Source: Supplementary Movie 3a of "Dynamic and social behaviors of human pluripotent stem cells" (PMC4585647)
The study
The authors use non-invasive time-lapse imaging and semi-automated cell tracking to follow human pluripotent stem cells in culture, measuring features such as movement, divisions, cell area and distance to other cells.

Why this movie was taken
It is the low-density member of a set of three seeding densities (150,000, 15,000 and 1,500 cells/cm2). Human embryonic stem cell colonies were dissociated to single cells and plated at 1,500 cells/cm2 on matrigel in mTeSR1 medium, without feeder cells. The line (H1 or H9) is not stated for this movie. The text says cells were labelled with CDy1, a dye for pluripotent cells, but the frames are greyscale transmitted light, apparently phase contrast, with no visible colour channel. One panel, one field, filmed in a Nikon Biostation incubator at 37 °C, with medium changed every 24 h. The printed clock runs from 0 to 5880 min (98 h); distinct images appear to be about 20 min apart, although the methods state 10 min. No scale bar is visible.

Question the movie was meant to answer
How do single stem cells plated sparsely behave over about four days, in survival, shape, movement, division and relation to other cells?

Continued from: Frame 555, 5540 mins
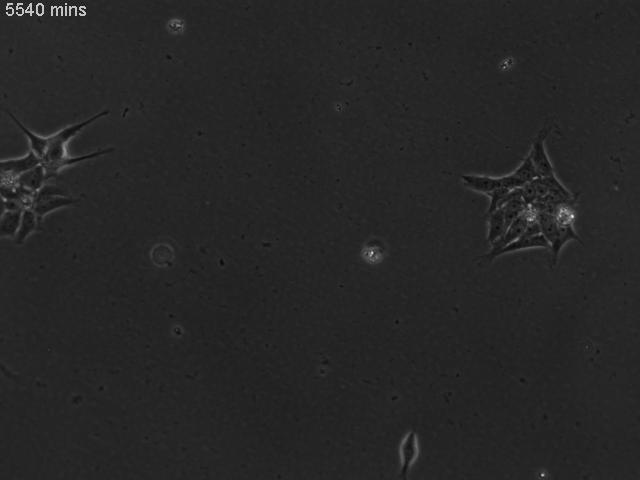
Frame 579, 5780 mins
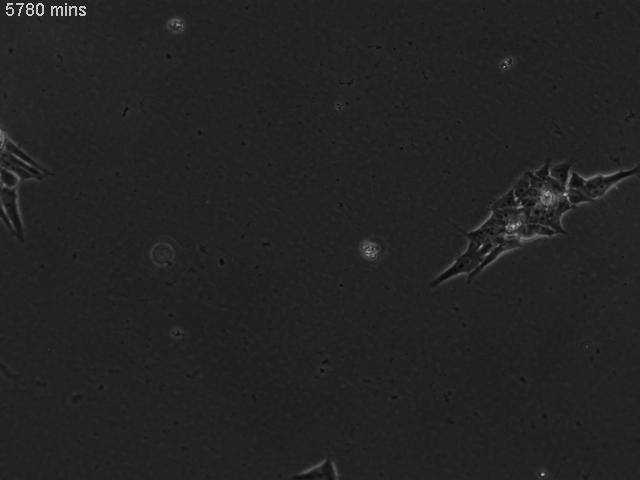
Both colonies stay cohesive while pulling themselves into new shapes. The merged colony holds a compact, many-cornered form until about 5660 min; its inward lower corner then sends out a long process by 5740, and by 5780 the whole group is a slanted strip, with a cell at the far end reaching the field edge. Its two debris masses turn to lie along the same slant, so the interior rearranges too. Outer cells gripping at both ends probably supply traction that cadherin contacts transmit inward.

In the opposite group, a spread cell near the long upper arms breaks up into bright beads within 10 minutes, at 5560 min, then condenses into a bright curved body carried with its neighbours through 5750. Blebbing death inside a colony is likeliest, suggesting contact does not guarantee survival; mitotic rounding is less likely. The group withdraws those arms, re-grips lower down, and largely leaves the field.

After about 5760 min the colony's shape suddenly overlaps only about 60% from one frame to the next, against about 90% just before, so the frames are probably further apart than the printed 10 minutes. The lone cell's apparent jump of more than a cell length may reflect those gaps, or a different cell may have entered.

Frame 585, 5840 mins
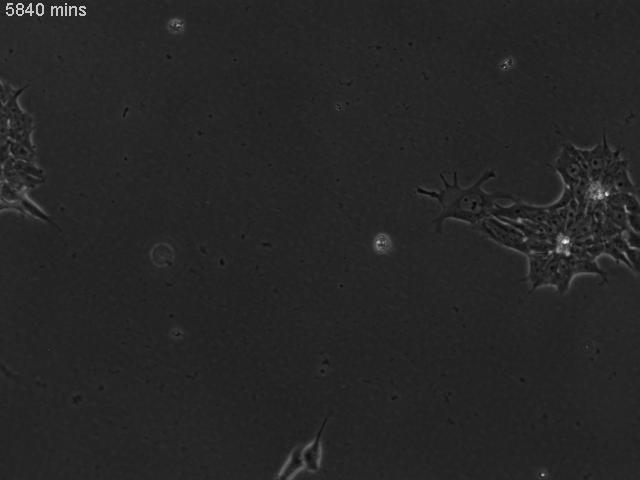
The lone cell at the lower edge probably divides. A flat cell with long arms and a single nucleus is there at 5820 min, a smooth, bright-rimmed sphere at 5830, and two joined spindle-shaped bodies close by at 5840. This fits mitotic rounding followed by daughters re-gripping the matrix, as in the earlier divisions and unlike the ragged blebbing of the dying cell. No furrow is caught. The printed 20 minutes is too fast for human mitosis with full re-spreading, and with everything else jumping between frames too, the real interval is probably longer; identity between frames is therefore likely rather than certain.

The merged colony spreads from a strip into a broad sheet of well over twenty cells, though overlap limits the count. Its outline grows by about a third in the printed hour, again more than division could supply in that time; missing time or cells from beyond the field edge must contribute. One edge cell sends a long process outward, hangs by a thin bridge at 5820, draws back by 5830, then an edge cell fans out finger-like protrusions at 5840 while still attached. Actin-driven protrusion is probably testing the matrix while cadherin contacts resist its escape.

The opposite colony returns as a cohesive, many-cornered sheet, so its earlier withdrawal was temporary.

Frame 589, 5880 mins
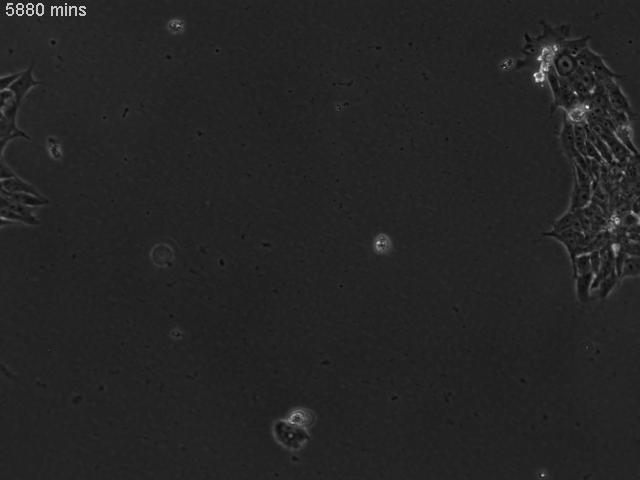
The merged colony stays whole while its straying edge cell ends up back against the sheet, so cohesion wins over escape. That cell draws in its finger-like protrusions by 5850 min and at 5860 is still attached at the margin, with its large nucleus and nucleoli clear; by 5870 no cell strays from the sheet, and the long gaps between frames leave its exact path unseen. Cadherin contacts probably held while myosin shortened the bridge. By 5880 the sheet has stretched along the field edge, with smooth inward-bowed margins between gripping corners. A new beaded bright cluster at its upper end, beside a cell with a large nucleus, could be a dying cell or carried debris.

The opposite colony splits into two pointed groups, perhaps still joined out of view. A bright body at its margin at 5870 lies free by 5880, probably a shed dead cell or debris.

The lower pair crawls inward still joined, each body with its own nucleus at 5850 to 5860 min, which supports division. At 5870 one partner is a smooth bright sphere while the other is stretched out, and by 5880 the second has contracted too, beside a granular bright body. Detachment or death of one daughter is likely; temporary rounding remains possible. Sparse cells can thus build colonies, but survival stays uneven.

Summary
Dissociated pluripotent cells must grip matrigel through integrins, crawl using actin and myosin, and rebuild cadherin contacts. None of these molecules is labelled, so their roles are inferred from other work. At 0 min a few spread cells sat among rounded bodies. By 480 min two cells had rounded and never re-spread, while another migrated, trailing debris. Two cells then divided in view, at about 750 and 1160 min; the second, the migrating cell, gave a pair of sisters that stayed attached. A medium change at 2560–2570 min removed the loosely held bodies. The sisters divided at about 2750 and 2880 min, giving four joined cells by 2890. The colony had about seven cells by 4080 and eight by 4440, probably by division alone. A neighbouring group, itself probably dividing as it arrived, touched this colony at about 4990 min and was incorporated by 5480. By the end the colony held well over twenty cells, some possibly from beyond the field edge. It repeatedly contracted, re-gripped and changed shape without breaking up. A re-attached single cell spread by 2620 min, but blebbed from 3310 and became inert. From about 5760 min the frames jump so far that the printed clock probably understates the elapsed time.

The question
The movie answers partly. Shape and movement are clear: single cells alternate between spindle, star and rounded forms, and crawl (0–1400, 3160 min). Survival is uneven, with likely deaths at 190–410 and 3310–3450 min, but no death marker confirms them. Division is seen directly as rounding, cleavage and re-spreading at 740–760, 1100–1180 and 2720–2770 min, with good evidence at 2870–2890; the sisters' cycle lasted roughly 26–28 hours. Later colony divisions (3650–3690, 4100–4160) and one lone cell's (5820–5840) are probable. Relations are clear once contact forms: sisters stay together from 1180 min and groups merge (4990–5480), though two edge cells part by 3410. Attraction before contact is unproven. One field, few cells and edge crossings prevent survival rates; only the first two generations of one lineage can be followed. In another study, most normal embryonic stem cells plated as single cells failed to divide and daughters often died (PMC4110749), so this founder was probably among a minority.

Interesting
First, the colony gathers and keeps debris, hauling in a stationary speck between 5260 and 5460 min, and carried debris survives the medium change that clears the dish. Its cells may bind or engulf dying neighbours. Transport is fairly certain, engulfment a guess. Labelled apoptotic bodies with a pH-sensitive dye, with phosphatidylserine blocked, would test it.

Second, the whole colony draws into a compact oval at 3710 min, is studded with blebs around its margin at 3720–3730, then re-spreads. The sister pair did something similar at 1430–1540 min. A probable division comes just before the colony's contraction, but blebbing of the whole margin points to shared myosin contraction, perhaps triggered by a rounding neighbour. The shape change is certain, the trigger is not. Imaging myosin and histone reporters, with low-dose blebbistatin, would separate them.

Third, rapid attachment does not secure survival: a lone cell flattens within 10 minutes near 2600 min, then probably dies about 12 hours later, so a late checkpoint may depend on contact. Confidence is low, from one cell; prior damage is possible, single founders did survive long enough to divide here, and a cell within a colony also probably died at 5560. Caspase imaging of single and paired cells, with E-cadherin-coated substrates or ROCK inhibition, would test this.

